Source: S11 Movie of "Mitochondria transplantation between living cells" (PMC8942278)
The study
The authors use FluidFM, a hollow atomic force microscope cantilever with pressure control, to take organelles out of single living cells and inject them into others, and follow what becomes of transplanted mitochondria.

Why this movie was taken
It is an example of following one individual transplanted mitochondrion in its recipient. The donor was a HeLa cell with its mitochondrial matrix labelled by su9-mCherry; the recipient is a human U2OS cell with its own mitochondrial matrix labelled by su9-BFP. Three panels show the same field. Left: su9-mCherry (transplant), in grey. Middle: su9-BFP (host mitochondrial network), in grey. Right: merge, transplant in red and host network in cyan; where both signals are strong the merge tends to white. Spinning-disk confocal microscope, 63x oil objective. The printed clock runs from 0 to 87 min over 88 frames, so about 1 min per frame; whether 0 min is the exact moment of injection is not stated. Scale bar 10 µm.

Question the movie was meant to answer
What happens over time to the transplanted mitochondrion and its matrix label in the recipient cell, and when and where do any changes occur relative to the host mitochondria?

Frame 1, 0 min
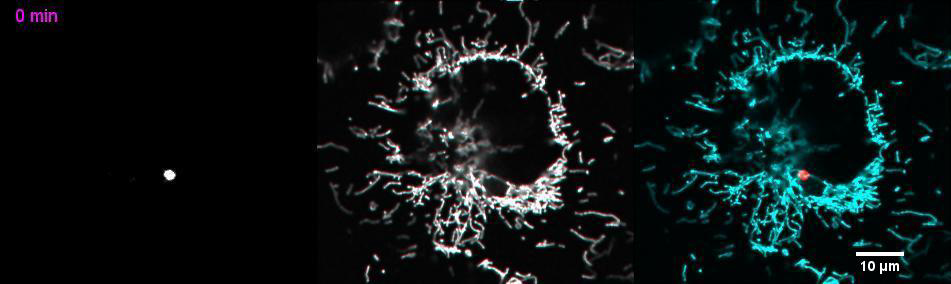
This U2OS cell keeps its mitochondria as a dynamic population of tubules, carried along microtubules and constantly reshaped by fission and fusion. Mitofusins join outer membranes and OPA1 joins inner membranes, after which matrix proteins can mix. The su9 presequence sends each fluorescent protein into the matrix, so BFP marks the host matrix and mCherry the matrix from the HeLa donor. If the recipient makes no mCherry, its appearance in host tubules would point to matrix mixing. The transplant might instead stay separate or be degraded; because mCherry tolerates acid and proteases well, lingering signal alone would not prove a living mitochondrion.

At 0 min the host network looks healthy, with thin tubules crowding around the dark, unlabelled nucleus and others spreading outward, so the cell shows no wholesale mitochondrial fragmentation after injection. The transplant sits beside the nucleus among these tubules as one compact sphere about 2 µm across, although its brightness may exaggerate its size. Rounding probably reflects extraction, since fluid pull is known to pinch mitochondria into beads. Nearly all mCherry remains in this body, and it appears distinct from the BFP tubules, so the two matrices have not detectably mixed. Closeness here does not establish membrane contact.

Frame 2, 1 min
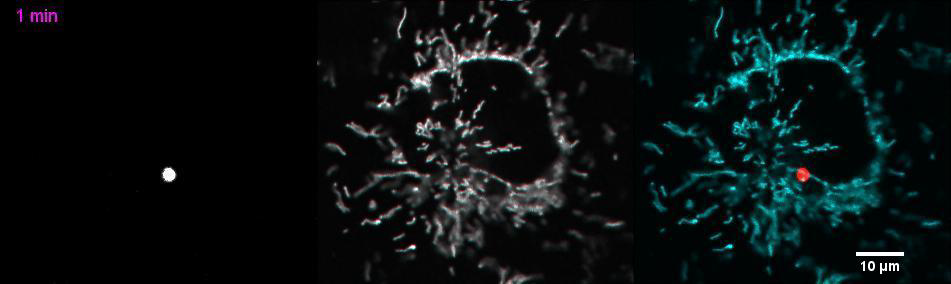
The transplant has not yet exchanged detectable matrix with its host. After a minute, mCherry is still held in one compact sphere that has barely moved, with no thread or haze of it in nearby BFP tubules. Host mitochondria usually travel along microtubules, so staying put suggests the transplant is not being carried by motors, though one minute is too short to tell whether it is tethered, crowded in or simply too bulky. A host tubule along the nuclear edge passes it at both times, yet shows no mCherry, so being this close has not led to detectable fusion.

The host network's new look is mostly a shift in focal height, since tubules over the nucleus sharpen while those lower down blur; it is not evidence of fragmentation or BFP loss. This higher view shows short mitochondria radiating from a point beside the nucleus, probably along microtubules from the centrosome, which would place the transplant near a major transport hub.

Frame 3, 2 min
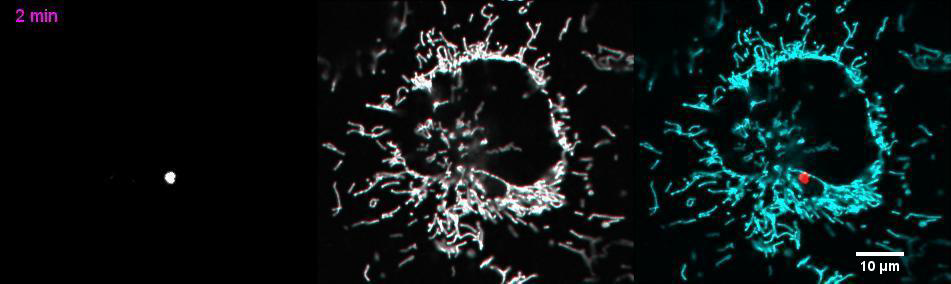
The transplant still holds nearly all its mCherry in one compact body and has shifted by less than a micrometre, so there is still no sign of motor-driven transport. It now looks slightly less round, which could mean a change in its shape or just a different focal plane. It lies against the host tubule along the nuclear edge, at the rim of a small pocket free of BFP, and that tubule shows no mCherry spreading along it. Matrix mixing usually follows quickly once inner membranes fuse, so the two probably remain separate even if their outer surfaces touch. A few barely detectable mCherry specks appear several micrometres away, toward the radiating host mitochondria. They might be small fragments or early transfer, but they are too faint to count unless they persist.

The host network is intact: tubules around and below the nucleus are sharp again while those over it blur, which supports the earlier focus explanation and argues against a stress response.

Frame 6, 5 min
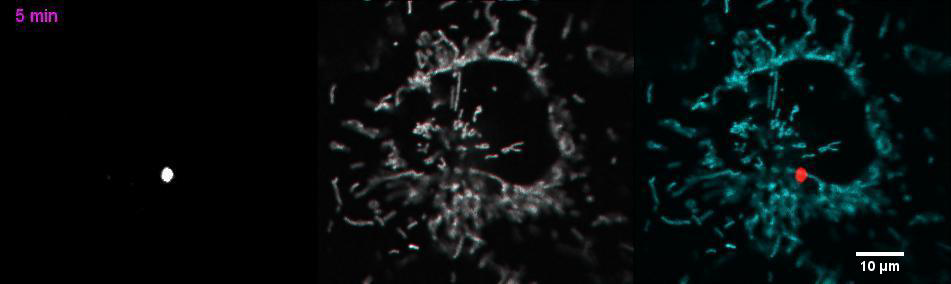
The transplant remains a separate matrix compartment. It has crept less than a micrometre toward the nucleus and looks slightly oval, and it now overlaps the host tubule along the nuclear edge. That tubule stays a thin BFP line where they overlap: BFP does not fill the donor body, and no mCherry runs along the tubule. The overlap may be contact or one lying above the other, but inner-membrane fusion has probably not occurred. Slow drift could be passive, or gentle tugging by neighbours.

The faint mCherry specks recur at nearly the same places, so they are probably real, perhaps fragments from injection or host autofluorescence. They do not grow into tubules, arguing against early matrix transfer.

The host keeps remodelling: a forked mitochondrion over the nucleus, continuous at 4 min, is two sharp pieces by 5 min, probably through Drp1-driven fission. Rising focus explains most of the blurring and dimming below, although some bleaching is possible.

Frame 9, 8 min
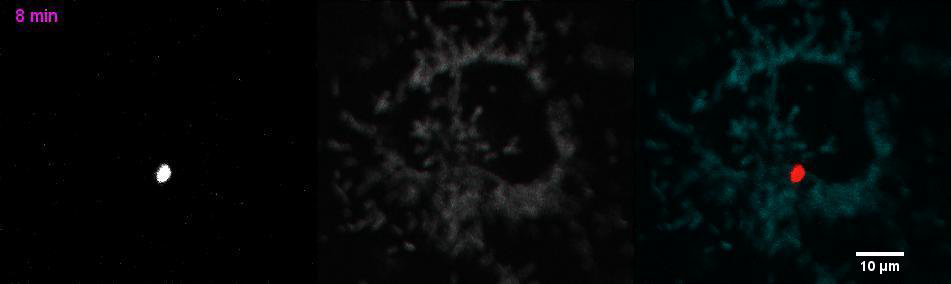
The donor matrix is still sealed off: mCherry stays in one compact, slightly oval body on the nuclear edge, with no extension along the host tubule there. Since 5 min the transplant has crept about 0.8 µm, but the host tubules around it shift about 0.6 µm the same way, and a small BFP dot inside the nuclear outline drifts partly with them. Most of this motion therefore belongs to this part of the cell, or to the stage, rather than to motors acting on the donor. Its changing tilt is too slight to call remodelling.

Host BFP fades and blurs steadily and everywhere at once, while tubules keep their places, which points to lost focus, perhaps with bleaching, rather than fragmentation or BFP leaving mitochondria. Fine contact can therefore no longer be judged. The mCherry points now scattered even outside the network are probably noise amplified by display scaling, not transfer, so mCherry brightness cannot be compared either.

The mitochondrion over the nucleus that parted at 5 min stays in two pieces, a Y-shaped body and a short detached tail, which supports fission there.

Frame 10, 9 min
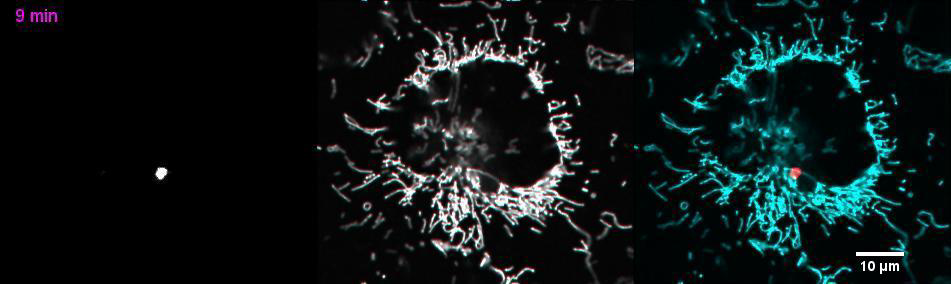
The transplant remains a separate compartment nine minutes in, and with the host tubules sharp again its surroundings can be judged. The mCherry body sits where the thin host tubule arches along the nuclear edge, above the BFP-free pocket. That tubule crosses the overlap as an unbroken BFP line, without BFP filling the donor body or mCherry spreading along it. The two may be touching or stacked, but their matrices have not detectably mixed, even beside such dense, potentially fusion-competent mitochondria. The donor body looks rounder and smaller, so its oval shape at 8 min was probably defocus.

Host mitochondria are still slender tubules radiating from beside the nucleus, with no general fragmentation. BFP cannot be made and imported this fast, so the fading was mainly lost focus, not substantial bleaching. The scattered mCherry points have vanished, supporting noise; one barely visible speck remains far to one side, too faint to call transfer.

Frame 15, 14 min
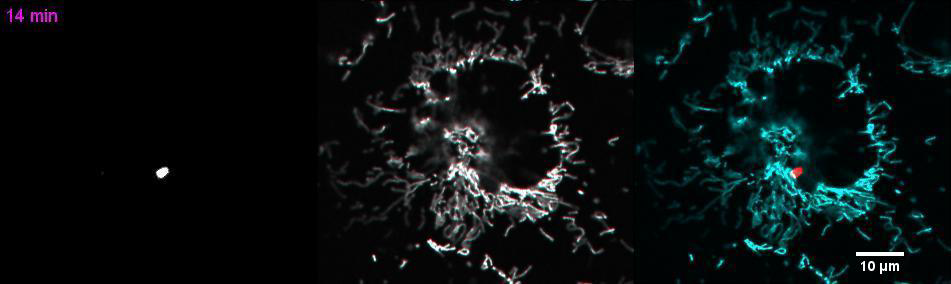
The transplant keeps its matrix to itself for five more minutes. From 9 to 13 min the host tubule arching along the nuclear edge stays in focus and continuous through the overlap, yet no mCherry spreads along it. Lasting proximity is therefore not enough for inner-membrane fusion; the transplant may lack the membrane potential or intact OPA1 that fusion generally requires, or the two may not touch. It moves no more than about half a micrometre, suggesting confinement rather than sustained motor transport.

At 14 min host tubules across the cell change appearance within one minute, and the arched tubule drops from view: an abrupt focus shift, not network collapse. This plane shows a denser tangle of host mitochondria near the presumed centrosome. The donor body now has a whitish rim on its network-facing side, where BFP and mCherry overlap. The rest remains mCherry-dominated, so a host tubule probably lies against or across it; mixed matrix should carry BFP throughout.

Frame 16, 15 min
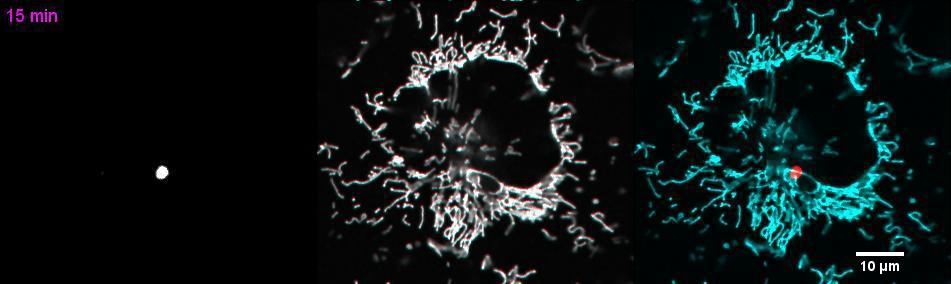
The transplant is still a separate matrix compartment, and the host network has not reorganised. The arched tubule along the nuclear edge is back as a continuous BFP line around the BFP-free pocket, and the forked mitochondrion over the nucleus is again in view and still Y-shaped. Mitochondria could hardly dismantle and rebuild so many structures in their old places within two minutes, which confirms that 14 min was a brief focus excursion. The dense tangle near the presumed centrosome has likewise given way to short, radiating mitochondria.

The donor body stays put at the start of the arch and looks round again. BFP still overlaps about a fifth of it, but now as the sharp line of the arch and a patch at its network-facing end, while the side over the nucleus has almost none. BFP arranged like this fits host tubules lying against or across the body better than host protein mixed through its matrix. No mCherry runs along the reappeared tubule, so 15 minutes of close proximity have produced no detectable matrix exchange. Whether the outer membranes touch remains unresolved.

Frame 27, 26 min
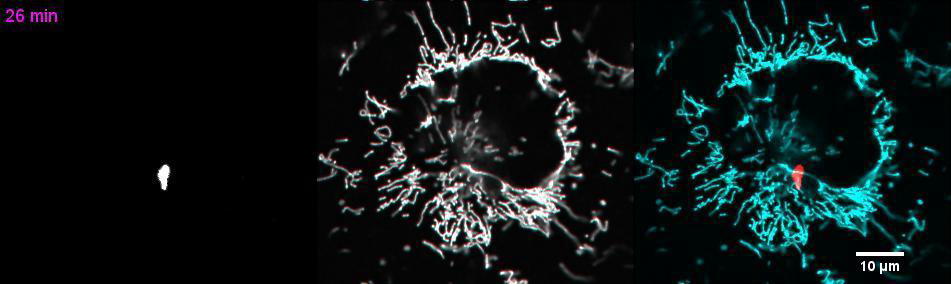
The transplant has begun to change shape: it stays round until 22 min, then lengthens from about 3.5 to 5 µm within a single minute. At 26 min it is a tadpole about 5 µm long, with its broad head still at the arched tubule on the nuclear edge and a narrower tail pointing away from the nucleus, along the BFP-free pocket toward the dense host network. The arched tubule and the forked mitochondrion over the nucleus stay in focus, so defocus is an unlikely cause. Directional stretching with the head in place suggests that one end is held while the other is pulled, probably by a microtubule motor or an attached host mitochondrion; in other cells KIF5B draws such tubules out along microtubules (PMC7478960). Its membranes can evidently deform, though this does not prove membrane potential.

No mCherry spreads into neighbouring tubules, so elongation has come before any detectable loss of donor matrix. A BFP band does run within the tail, brighter than the space on either side, while the head's nuclear side lacks it. The tail may be stretching along a host tubule, or a little host matrix may already have entered; the frames cannot tell. Host tubules keep rearranging into loops and radial strands without collapsing.

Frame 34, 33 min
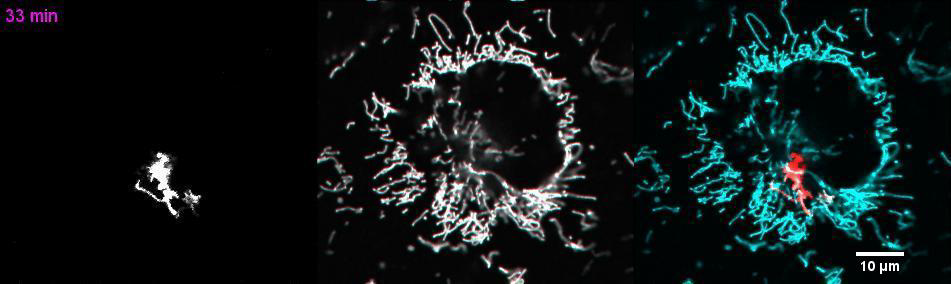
The transplant has probably fused with the host network, after almost half an hour as a separate compartment. By 28 min it is a bent rod holding all detectable mCherry, with a narrow foot reaching toward host mitochondria across the pocket. One minute later mCherry fills a branched cluster just beyond the foot, about 1 µm away, and more faintly a host strand at the rod's other end, near the presumed centrosome. BFP was already at both places at 28 min, nearly as bright, with no mCherry. Donor matrix therefore seems to have entered existing host tubules within a minute, as expected once inner membranes fuse; elsewhere, photoactivated matrix protein fills a continuous compartment in about 2 s (PMC3981180). The cluster is only faintly joined to the foot at 29 min and then separates, suggesting brief fusion followed by fission, although the join itself is not resolved.

By 33 min the body is irregular and branched, spanning over 10 µm, and a thin new thread runs from its lower part into the host network. Donor fragments landing on host tubules remain possible, but degradation would more likely leave rounded puncta. The main trunk stays mCherry-dominated, so mixing is incomplete. A permanent loss of membrane potential or OPA1 is now unlikely. Host mitochondria remain tubular, so the change is local.

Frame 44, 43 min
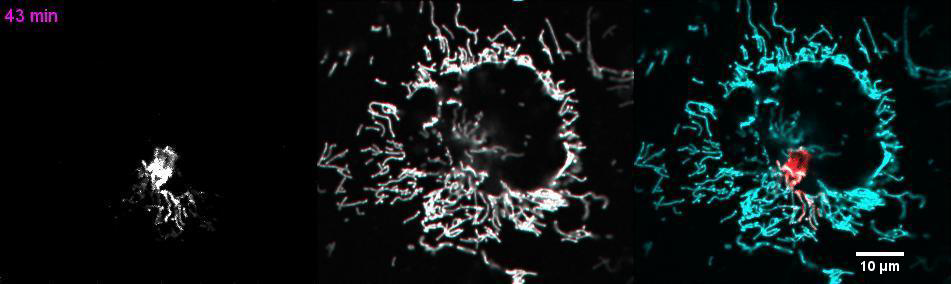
The transplant is being taken apart and shared into the host network, so fusion now looks much more likely than fragments merely lying on host tubules. Its lower trunk narrows to a neck that gaps at 36 and 38 min but is joined again at 37 and 39 min, and a thin strand still links body and lower piece at 42-43 min. This could be repeated fission and refusion or a neck too thin to see in some frames; a lasting division is not established. The BFP-positive cluster loses its compact mCherry signal between 36 and 39 min, while fainter mCherry spreads nearby. From 38 to 43 min the lower piece becomes several slender tubules carrying both mCherry and BFP and running outward among host mitochondria. Repeated fusion and fission would mix and dilute donor matrix in just this way; degradation should instead give rounded puncta. The faintest specks may partly be amplified noise.

Exchange is uneven: the body at the nuclear edge dims but stays mCherry-dominated, crossed by a sharp BFP-positive strand, so part of the donor matrix is probably still unmixed. Host mitochondria remain tubular and show mCherry only near the transplant.

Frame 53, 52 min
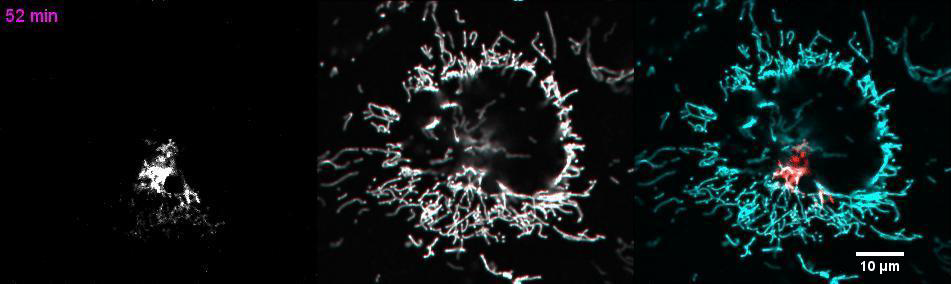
The host network keeps diluting the donor matrix while a reservoir remains at the nuclear edge. By 46 min most of the slender mCherry-rich tubules below the body lose their strong signal, and a faint fan of mCherry threads persists to 50 min among the radiating host tubules, reaching some 10-15 µm away. Because this haze recurs and stays within the nearby network, it is probably real donor matrix rather than mostly noise, as I suggested at 43 min. Repeated fusion and fission would spread it this way.

The reservoir itself is uneven: its lower part carries both mCherry and BFP in a branched tangle, whereas the upper part stays mCherry-dominated until about 50 min, then becomes thinner and patchy. A second site lights up across the BFP-free pocket, where a compact mCherry dot has sat since about 44 min: between 50 and 51 min branched BFP-positive tubules there, in place a minute earlier, gain strong mCherry, and they keep it at 52 min. Host tubules elsewhere stay equally sharp, so focus is an unlikely cause. Fusion of a small donor piece would deliver label this fast, though its route is not seen. Host mitochondria stay tubular, with no sign of wholesale clearance.

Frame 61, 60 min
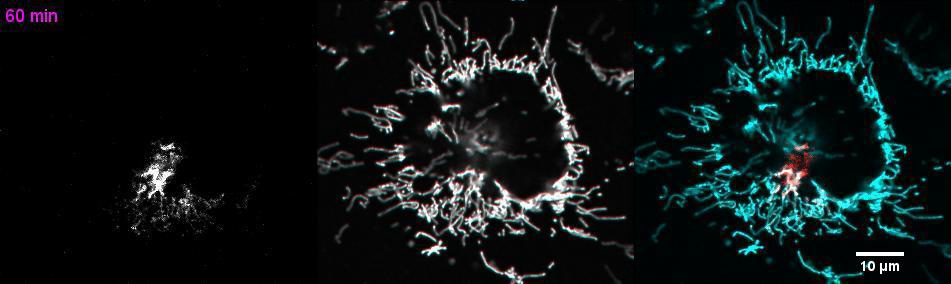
The host network now takes up donor matrix at two sites, and the label keeps spreading outward. The mCherry-rich piece across the BFP-free pocket persists at 53 min, shrinks by 55-57 min and is gone as a distinct body by 59 min. The tubules in its place stay sharp, BFP-positive and faintly mCherry-labelled, so it was probably a small donor piece that fused and was diluted, rather than a feature revealed by focus.

The reservoir at the nuclear edge shrinks more slowly. Its lower part changes from a broad tangle into a narrower trunk in which mCherry and BFP increasingly coincide, with branches continuous with radiating host tubules, suggesting ongoing mixing. The upper part stays mCherry-dominated but becomes dim and diffuse; this could be remaining unmixed matrix or out-of-focus light.

By 59-60 min faint mCherry reaches nearly 20 µm along the network beneath the nucleus, although display scaling may exaggerate this edge. Host mitochondria remain tubular, and no rounded mCherry puncta accumulate, so degradation is not evident.

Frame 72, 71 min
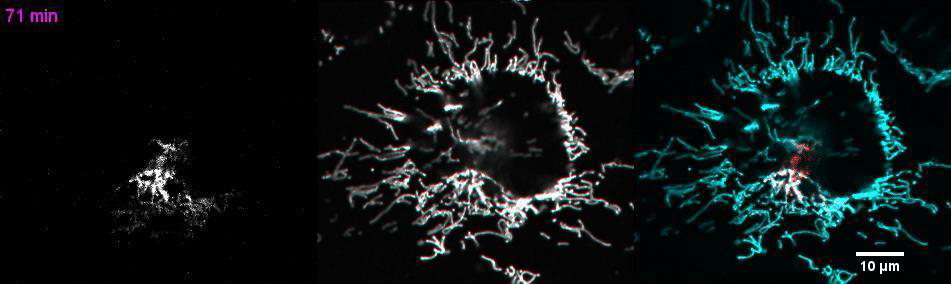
The host network is absorbing most of what remains of the donor reservoir, turning a compact store into label shared among ordinary tubules. Between 60 and 71 min the thick lower mCherry trunk opens gradually into slender branches that coincide with BFP and continue into the radiating host tubules. This fits continued fusion and matrix mixing, with fission and transport spreading the mixed tubules. The upper part remains mCherry-dominated, but thins into a dim, patchy remnant; it may be unmixed matrix, or mixed tubules whose BFP is too weak to see at this focus.

Host remodelling may open new routes. By 64 min a thin BFP tubule spans the pocket along the nuclear edge, apparently linking the mixed region to the bundle beneath the nucleus. From there host tubules run on along the nuclear edge to the next fan, and from about 62 min a faint mCherry line follows them, so the fan's tubules carry weak but repeatable label. Since some label lay there a few minutes before the pocket was bridged, this link is not its only route. On the opposite side of the nucleus the perinuclear chain parts by 62 min and stays parted, with no mCherry there, so this looks like normal host dynamics. No rounded mCherry puncta accumulate.

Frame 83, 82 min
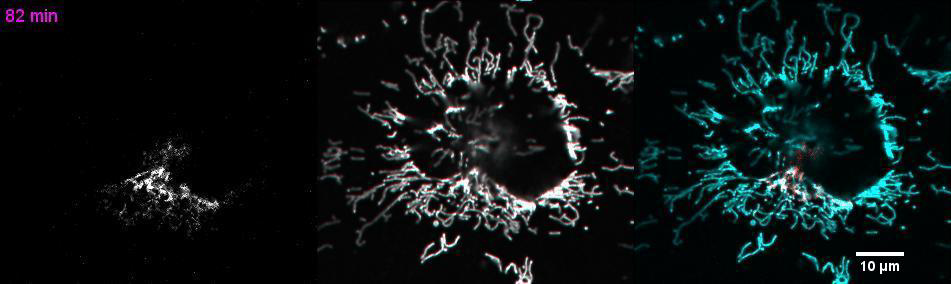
The host network is levelling out donor matrix across the perinuclear region, mainly sideways along the lower nuclear edge. The mCherry-rich trunk keeps breaking up into a finer mesh of BFP-positive tubules. The host bundle beneath the nucleus, already labelled, becomes richer in mCherry at about 74-76 min, and by 82 min a nearly continuous labelled band joins it to the old reservoir. Repeated fusion and fission would pass matrix along in this way, perhaps through the thin link across the pocket.

Exchange appears limited by how tubules connect. The neighbouring fan of host tubules was continuous with the bundle until 72 min; a narrow gap then opens and mostly persists. The fan keeps the faint mCherry it already had but gains none while the bundle brightens, as expected if fewer tubules now join them. This is suggestive only, because the fan's signal is close to the detection limit. The far side of the nucleus shows no clear mCherry.

The upper mCherry-dominated remnant brightens briefly at 72-73 min, then becomes dim and diffuse by 80-82 min. It may be mixing, bleaching or leaving focus. Host mitochondria stay mostly tubular, and mCherry does not collect in rounded puncta, so degradation is still not evident.

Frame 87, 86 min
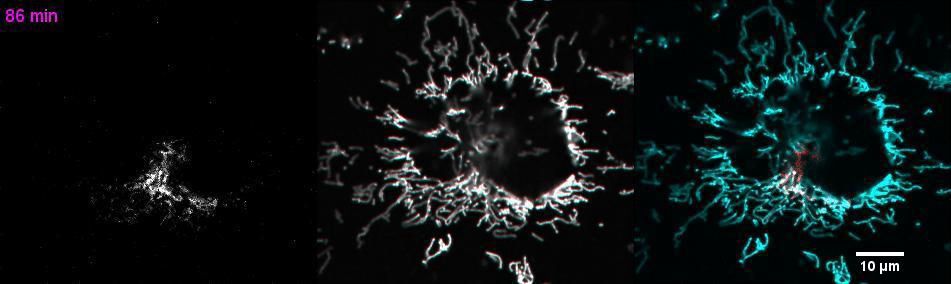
The host network keeps its share of donor matrix but has not evened it out. Between 82 and 86 min the mCherry stays concentrated in the BFP-positive mesh at the nuclear edge and the bundle beneath the nucleus, with a fainter haze among the tubules fanning outward. Nearby host tubules visibly rearrange each minute, so continued mixing is plausible, but the overall pattern changes little.

The upper mCherry-dominated remnant, diffuse at 82 min, reappears as a narrow strand by 84 min and persists to 86 min. It had therefore not been lost to bleaching or complete mixing; a shift in focus or position is more likely. BFP is weak and blurred there, so the strand may be unmixed donor matrix or mixed tubules with BFP too dim to see.

The neighbouring fan keeps very faint mCherry at 85-86 min, no weaker than at 82 min and well above that on the far side of the nucleus, where tubules remain essentially BFP-only. A gap still separates the fan from the bundle, consistent with exchange limited by connections between tubules. No rounded mCherry puncta accumulate.

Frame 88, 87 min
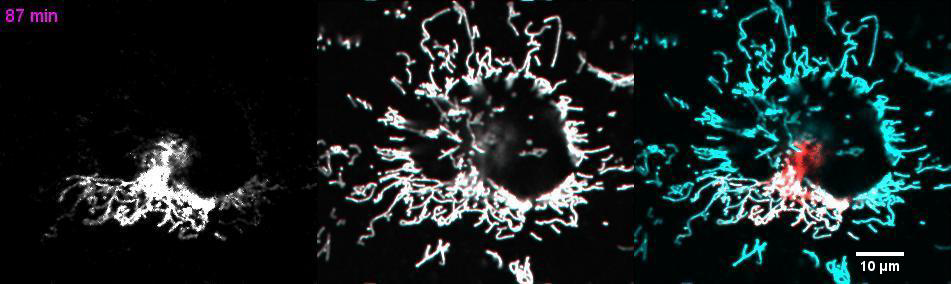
The host network has shared donor matrix more widely than the dimmer frames revealed. At 87 min mCherry traces slender, branched BFP-positive tubules running 15-20 µm and more from the old reservoir, along the whole fan beneath it and the bundle under the nucleus. Label cannot fill so many tubules in one minute, and both channels brighten together, so a change in exposure or display probably exposed matrix already there. Bleed-through from BFP is unlikely, because equally bright host tubules beyond the opposite nuclear edge lack clear mCherry.

The neighbouring fan, only faintly labelled before, is now plainly mCherry-positive, though weaker than the bundle. At the same straight-line distance of 12-16 µm from the reservoir, tubules beneath the nucleus carry strong mCherry while those on its far side carry almost none, so distance alone does not set the pattern. The gradient away from the reservoir fits dilution through successive fusion and fission, with mixing still incomplete. The upper remnant stays mCherry-dominated, but BFP is blurred there, so its state remains unresolved. Tubular label without accumulating round puncta supports integration over wholesale degradation.

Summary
The U2OS cell keeps its mitochondria as tubules that travel, fuse and divide, so matrix proteins can be shared through fusion and then spread by repeated fusion and fission. From 0 to 22 min the HeLa transplant stayed a compact, nearly motionless sphere at the nuclear edge. Its mCherry remained in one body, although host tubules overlapped it. Between 22 and 23 min it stretched into a tadpole, probably because one end was held while the other was pulled. At 29 min existing host tubules just beyond both ends of the stretched body gained mCherry within one minute, and by 43 min its lower part had become slender double-labelled tubules. A second site across the pocket lit up equally fast at 51 min. From 46 to 82 min the reservoir thinned while label spread through the fan beneath it and the bundle under the nucleus, with a trace in the next fan from about 58 min. By 87 min mCherry traced host tubules 15-20 µm away, most strongly near the reservoir. Host mitochondria stayed mostly tubular; brief whole-field blurring, as at 8 min, was mainly lost focus.

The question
The transplant first stays separate, then elongates, and from 29 min its matrix label enters host mitochondria beside the nucleus and spreads outward. The movie answers this for most of the label. The first visible transfer falls between 28 and 29 min, because host tubules that already carried BFP gained mCherry while their BFP barely changed; the membrane join itself is not resolved. Frames at 0 and 26 min show a compact, then stretched, body; those at 28-43 min show the transition; 60 and 87 min show mCherry along BFP-positive tubules, which strongly favours matrix mixing. Because display brightness varies, the amount transferred and the arrival times of faint label cannot be measured. Degradation of a minor fraction cannot be excluded, and the label does not report whether donor DNA or respiratory function survives.

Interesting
First, the transplant lay beside host tubules for over 20 min and stretched before it gave up any detectable mCherry. It may need to regain membrane potential, since in another human cell line low potential goes with loss of fusion-active OPA1 (PMC5346411), or be pulled into a suitable contact. The order is clear in this cell, the cause a guess; a BFP band within the tail leaves open some earlier entry of host matrix. A potential dye, nocodazole, and recipients lacking mitofusins or OPA1 would test it.

Second, label spread unevenly: the fan and bundle near the reservoir filled, while tubules on the opposite side of the nucleus stayed essentially BFP-only even at the same straight-line distance. Connections between tubules probably limit exchange, though the path around the nucleus is longer. I am fairly confident of the pattern. Photoactivating host matrix at matched path lengths, with and without Drp1, would measure this.

Third, the upper donor remnant was still mCherry-dominated at 87 min, long after the lower part mixed. Part of the donor may have been pinched off before fusing, or BFP may simply be out of focus; my confidence is low. Z-stacks, photobleaching of the remnant and a lysosome marker would distinguish these.

